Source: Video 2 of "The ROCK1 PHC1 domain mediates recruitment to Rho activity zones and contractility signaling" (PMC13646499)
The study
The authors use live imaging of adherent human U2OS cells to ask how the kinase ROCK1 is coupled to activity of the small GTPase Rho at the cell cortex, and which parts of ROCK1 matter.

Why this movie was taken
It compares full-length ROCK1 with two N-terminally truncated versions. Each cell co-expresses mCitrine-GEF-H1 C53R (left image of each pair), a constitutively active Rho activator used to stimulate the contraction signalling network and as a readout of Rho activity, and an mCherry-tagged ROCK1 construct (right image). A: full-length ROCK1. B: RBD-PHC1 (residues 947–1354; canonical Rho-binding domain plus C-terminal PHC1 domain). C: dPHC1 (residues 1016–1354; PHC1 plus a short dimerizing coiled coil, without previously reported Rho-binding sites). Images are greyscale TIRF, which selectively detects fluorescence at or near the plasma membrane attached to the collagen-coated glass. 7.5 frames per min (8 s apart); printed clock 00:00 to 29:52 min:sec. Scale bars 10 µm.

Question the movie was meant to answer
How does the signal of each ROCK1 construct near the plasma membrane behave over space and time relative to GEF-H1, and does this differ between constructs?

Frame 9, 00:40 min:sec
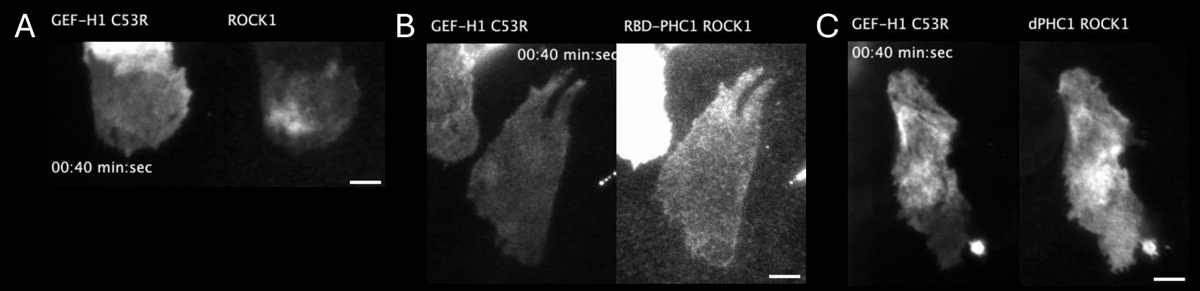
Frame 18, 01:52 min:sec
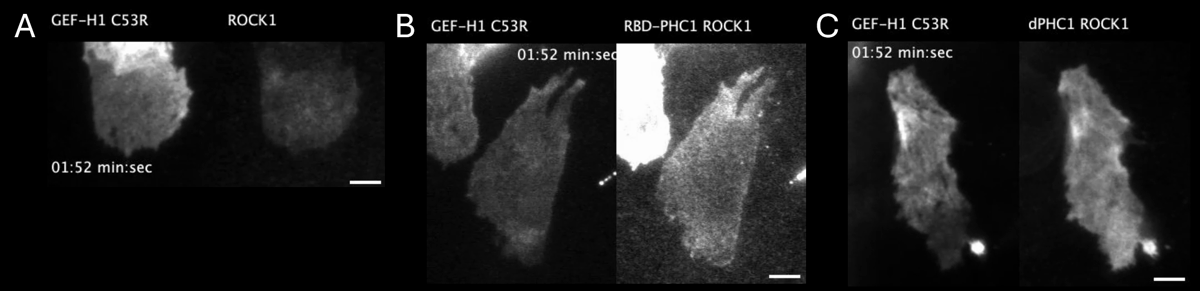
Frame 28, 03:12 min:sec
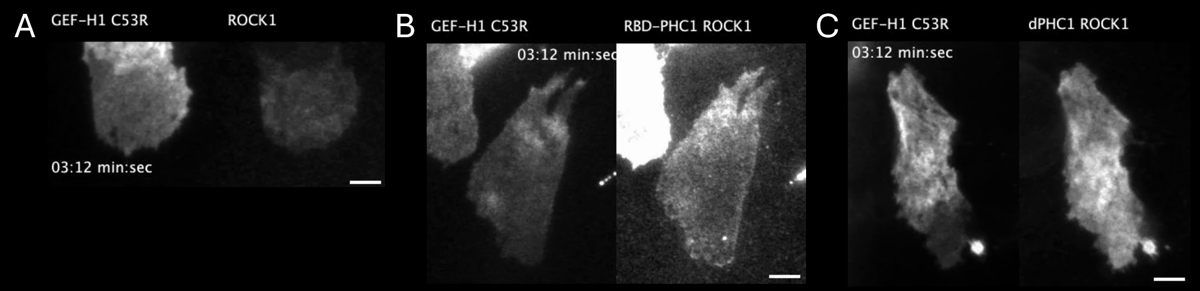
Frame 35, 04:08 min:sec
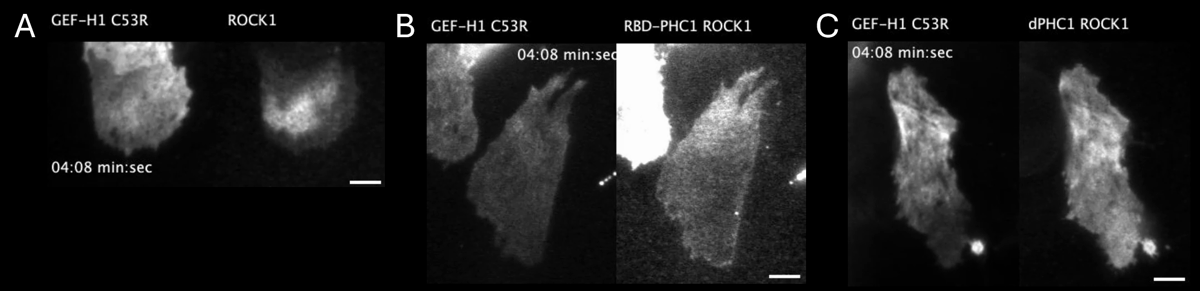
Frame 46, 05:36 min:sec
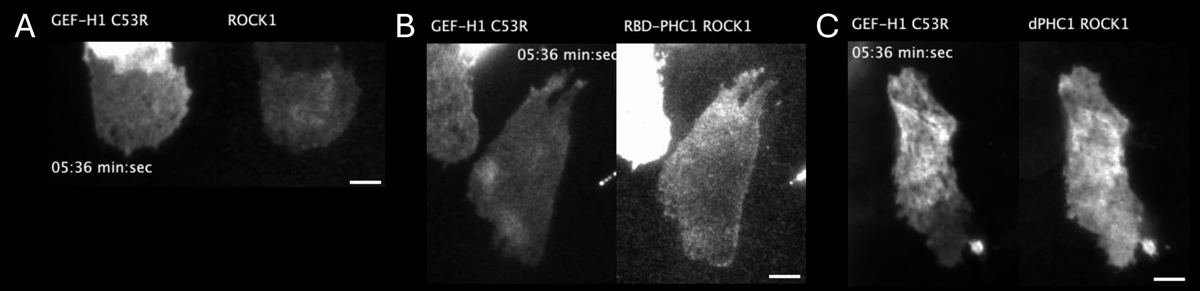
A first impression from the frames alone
The flank oscillator slows steadily and then falls silent, while the finger base keeps firing. Read from the sampled frames and notes, GEF-H1 flank or broad-end events begin near 00:50, 02:48, 04:56, 08:08, 10:50, 14:56 and 20:00. The gaps are roughly 2, 2, 3, 3, 4 and 5 min, and no flank event follows after about 21:36 to the end. Finger-base bursts go on (25:20, 27:12, 28:56), often about 2 min apart, with no comparable slowing. Bleaching would lower amplitude but not stretch intervals, and the flank patches at 15:12 and 20:56 are among the strongest. Inference: the flank cortex moves gradually out of the oscillatory regime, with period growing before arrest, while another part of the same cell does not. Possible causes are slow build-up of an inhibitor (myosin, or the fragment competing for Rho), loss of an activator, or a local change in adhesion or tension. The notes describe each event but not this trend.

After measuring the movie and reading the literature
Cell flank stops pulsing, without first slowing down
In one cell, one side produced five strong waves of a contraction signal about every five minutes and then stayed silent for the last eight minutes of the movie, while the other end of the same cell kept pulsing.

First, what could not be tested. This is one RBD-PHC1 cell with one silence, cut off by the end of the movie; a skipped beat and lasting arrest look alike. No myosin, Rho or adhesion signal was recorded, so no cause is established.

The cell has two pulsing territories: the serrated flank with the broad end, and the finger base. Seven flank events are real, no large one was missed, and nothing of their size follows after about 22 min. The finger base fires throughout, near every 2 min, without a trend. Basal signal, outline and sharpness are steady, so detachment, defocus or bleaching are unlikely.

The steady slowing is true only of the pooled list (1.9 to 4.9 min, rank correlation 0.94, p 0.008). At fixed positions it is significant at 0 of 4 sites. The list mixes five full waves (intervals 4.8, 5.6, 4.1, 4.8 min) with two small partial events at 3.1 and 8.1 min, which then disappear. Against this reading, mid- and lower-flank gaps do lengthen after 6-8 min, each site has few intervals, and I drew the two classes after seeing the data. A gradual drift therefore keeps some weight.

The silence lasts about 1.9 periods and follows a strong wave. A memoryless process would give such a gap about one time in seven, so it is notable mainly because the earlier waves were so regular. Across 13 cells, 6 have at least one tile with a final gap over 1.5 times any earlier one, but a whole territory going silent is clear only here; the nearest other case, V8C, fades and continues weakly. Slowing in most active tiles occurs in 2 of 10 evaluable cells, one a control and one with mPHC1, neither with this fragment. RBD-PHC1 does not build up on the silent flank, and the paper reports no effect of it on GEF-H1 pulses.

Activity in the upper cell nearly doubles as the flank falls silent, which suggested a shared pool. The test went against it: before the silence the two halves rise and fall together on the slow scale (r +0.61), and the opposition comes only from the final switch.

The nearest opened paper, PMC7710677, already shows that this network starts and stops sharply with GEF-H1 level and pulses irregularly with noise. What is left is one local example. The source paper averages over the attachment area; its figure with this cell's kymograph could not be opened, and the gels in its source-data file are unrelated.

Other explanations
1. Gradual drift with growing period before arrest, as first proposed (20%). For: pooled rho 0.94 (p 0.008); mid and lower flank lengthen after 6-8 min. Against: 0 of 4 sites significant; upper flank, broad end and full waves flat.
2. Redistribution of a shared limited pool from flank to finger base (5%). For: in the last 5 min mean excess in the lower cell falls 7.2 to 3.7 and in the upper cell rises 7.8 to 13.3; slow correlation over the whole movie -0.78, shift p below 0.01. Against: before 22 min that slow correlation is +0.61, so the opposition comes only from the final switch; the fast flank-finger anticorrelation before 22 min is not significant (r -0.14, p 0.16); significant slow opposition appears in 2 of 13 cells, V2B and V8B; a near-constant whole-cell total is not special (V4C is steadier, CV 0.04 against 0.09).
3. Local change in adhesion, tension or contact, or light/temperature drift (10%). No adhesion or tension readout. Edge, area, basal signal and sharpness are stable, and V3B shows no slowing, which argues against a common drift.
4. Fragment build-up or competition for Rho (5%). Against: raw and background-subtracted flank RBD-PHC1 does not build up (60-73 to 50); the paper reports no effect on GEF-H1 pulse height or frequency; slowing occurs in control and mPHC1 cells. Not excluded locally, as there is only one RBD-PHC1 cell.

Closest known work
Nearest: PMC7710677 (opened, passages). Same U2OS GEF-H1 C53R network; tuning GEF-H1 starts, saturates and reverses the dynamics; sharp (subcritical Hopf) limits; irregular noise-triggered pulses; spatial model. Left as new: one spontaneous silence confined to one territory of 1 cell while another continues.
PMC11966648 (opened, passages): model of the same network with oscillating, stable and coexisting regimes; theory only.
PMC11378911 (opened, passages): excitable Rho with myosin II as slow negative feedback in endothelial retractions; no regional arrest in what I read.
PMC10659369, PMC9206115 (abstracts only): GEF/GAP availability changes cortical wave state in other systems.
Graessl 2017 (PMC5716289) could not be opened and may already show regional silence.

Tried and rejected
Shared-pool redistribution: before 22 min slow correlation is +0.61, opposite to prediction. Missed flank events at 11-20 or after 22 min: none of size. Two-to-one alternation of large and small events: only two small events, plus a minor edge-related bump at 13.6 min. V8C as a second silent territory: fading only. A check wrongly used 8 s per frame for V8 (printed clock shows 16 s), so its V8 minutes must be doubled; gap ratios are unaffected. V7 excluded: its panel-B 'initial silence' in a check fits a clock still at 00:00. A check (5 or more events per tile): terminal silence of at least 8 min in 8/16 V2B, 3/21 V1B, 2/6 V3B and 1/11 V2C tiles; tiles within a cell are not independent. Bleaching, focus, retraction and duplicate frames do not explain the silence.

